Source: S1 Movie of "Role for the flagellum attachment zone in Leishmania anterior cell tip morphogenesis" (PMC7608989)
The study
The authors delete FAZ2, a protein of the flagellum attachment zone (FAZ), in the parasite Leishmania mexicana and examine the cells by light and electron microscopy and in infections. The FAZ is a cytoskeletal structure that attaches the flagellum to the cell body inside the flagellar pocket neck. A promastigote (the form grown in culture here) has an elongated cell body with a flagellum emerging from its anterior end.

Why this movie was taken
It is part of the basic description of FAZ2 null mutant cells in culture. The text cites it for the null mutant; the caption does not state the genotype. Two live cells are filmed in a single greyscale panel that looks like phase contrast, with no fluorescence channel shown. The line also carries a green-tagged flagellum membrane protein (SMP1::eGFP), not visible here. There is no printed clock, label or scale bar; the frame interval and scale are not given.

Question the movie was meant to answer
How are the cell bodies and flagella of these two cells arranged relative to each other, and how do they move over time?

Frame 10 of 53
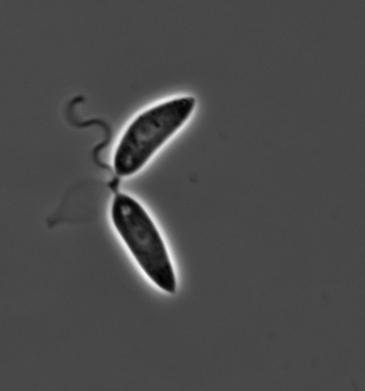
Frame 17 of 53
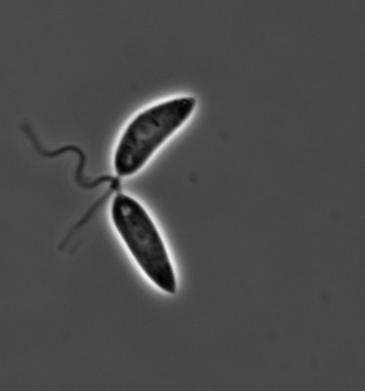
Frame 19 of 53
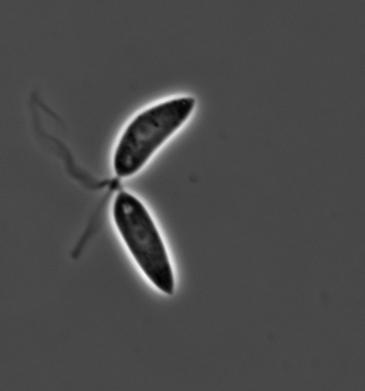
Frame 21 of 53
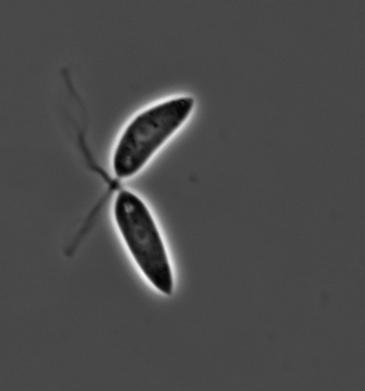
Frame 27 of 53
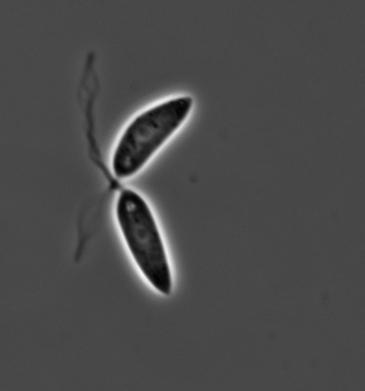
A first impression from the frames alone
Lower body turns when the flagellum beside the upper cell starts fast beating, suggesting that flagellum belongs to the lower cell. Frames: the lower body pivots 7-8° after the flagellum beside the upper cell switches to fast beating, while the upper body, which that flagellum lies against, turns by only about 1°. The earlier small pivot of the lower body (frames 1-5) also coincides with a vigorous phase of this flagellum, when it throws a large loop near its base. By frames 27-34 and 50-53 its base lines up through the knot with the lower cell's stalk. In frame 34 the second flagellum appears to run through the knot toward the upper cell, giving an X-shaped geometry. Inference: a flagellum anchored in the lower cell's pocket would turn that cell when it changes activity, so coupled movement adds mechanical evidence for crossing that does not depend on overlap alone. Alternative: both cells feel the force but only the upper one is stuck to the glass.

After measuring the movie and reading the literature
Joined parasites: flagella probably cross at the join
In two filmed pairs of Leishmania cells joined near the bases of their flagella, the body that turned when one flagellum changed or beat slowly was that of the opposite cell, which suggests, but does not prove, that the flagella cross at the join.

Two limits come first. Neither movie lets an axoneme be traced through the knot, and there is no control for one cell sticking to the glass more than the other. Whose flagellum is whose is therefore inferred.

FAZ2-null Leishmania divide but often stay joined by a membranous bridge between their flagella. In S1 one such pair forms a V. The first reader saw the lower body turn when the flagellum beside the upper cell (A) changed its beat.

The turn is real: 6.8° for the lower body against about 1° for the upper, with noise near 0.5° per frame, starting within a frame of A's switch. Of three visible changes in A, two come with a lower-body turn; the third (frames 50-52) does not. Across all frames turning does not follow A's activity (rho 0.04).

At the knot, A leaves with a median 25° bend from the lower stalk, B with 4° from the upper stalk; the opposite pairing would need about 90° bends. A check against random directions weakens this: my search sectors favour that pairing, A's alignment is no better than chance within its sector, and only B's is better. More telling is the change in time: A is bent about 44° from the lower stalk before the switch, and 9° at frame 21, while the stalk swings about 30°. A base that straightens and takes its own cell with it would look like this, and the known slow beat of single cells is curved and rotates the cell. That cause is untested here.

S2 is a second, independent pair. The slow flagellum beside the upper cell leads rocking of the lower cell by two frames (r 0.88, p 0.001-0.002), in both later portions of the film; the upper body shows no significant relation. The other flagellum is only weakly related to the lower body (p 0.046), and can be seen looping from near the upper cell's tip. In both pairs the lower cell is the more mobile, so unequal sticking remains a rival.

The source never says which flagellum belongs to which cell, but Fig 5A shows crossing plainly and Fig 1G probably does, while Fig 5C shows a sharp turn. S4 Fig plots swimming of joined pairs, not body turning; S5 Movie shows the bridge without cell bodies.

Verdict: observation confirmed; crossing about 75% likely in S1, cause of the turn about 50%. What is new is live motion in 2 of 2 pairs, no wider. Axoneme tracing, or live eGFP in many pairs, would decide it.

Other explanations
1. No crossing: each flagellum belongs to the cell it lies beside; the bridge passes force to both and the upper cell is merely stuck (about 20%). For: a membranous bridge is real, so force at the knot reaches both; the less mobile cell is the upper one in both pairs; sharp turns near the bridge occur (Fig 5C). Against: both flagella would have to turn about 90° at the knot (B-lower median 89°, A-upper 93°); the upper cell is not fully stuck (3.4° range); in S2 the flagellum-body correlation, which does not depend on amplitude, is also absent for the upper body, although a stuck body would also lose signal to noise (SD 0.51 against 2.07°).

2. B drives the lower cell in S1, or the flagellum beside the lower cell does in S2 (about 15%, as an alternative driver; not exclusive of crossing). For: B also changes appearance around frames 14-19; in S2 the distal part of the flagellum beside the lower cell is weakly related to the lower body (r -0.43, p 0.046; upper r 0.56, p 0.33), and its proximal loop also varies in step (|r| up to 0.74, measure contaminated). Against: the S2 link with the other flagellum is twice as strong (0.88).

3. Drift, relaxation or tracking error (about 3%). Against: two angle measures and the rotation control agree.

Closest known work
Nearest: PMC7608989 (the source; opened, passages, one section and figures): same bridged pairs, and its images already show crossed flagella. What is left as new is only the motion: one body turning with the flagellum beside the other cell, in 2 of 2 live pairs.
PMC7595685 (opened, passages): the slow base-to-tip beat rotates a Leishmania cell; the fast tip-to-base beat is nearly straight. Same beat behaviour, in unjoined cells.
PMC7712620 Vickermania (opened, passages): two flagella joined on ONE cell act as a single entity and aid motility. Differs: one cell, natural state.
PMC10953051 (opened, passages): summarises FAZ2 loss as flagellum-to-flagellum connections delaying segregation; nothing on crossing in what I read.
PMC6442623 FAZ5 mutant (opened): no match for connected, two cells or rosette.
PMC8244899 FAZ7 (search abstract only, not opened).

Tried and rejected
First upper-body registration used an off-cell mask; redone. Debris centroid tracking failed; replaced by template matching. S1 turning against flagellum-zone frame difference: null (rho 0.04). S2 zero-lag correlation: null (rho 0.18, p 0.25); the result appears only when lags -4 to 4 are scanned, and the surrogate test uses the same scan. S2 frames 1-10 were excluded from the main S2 test because slow beating is not established there. Angular-sector null: shows that my first-draft counts '18/18' and '41/41' are largely built in, so they are withdrawn as evidence. Varying the darkness threshold for A (n = 12-22) leaves the median A-lower bend at 21-31°. Wave direction was not measured.

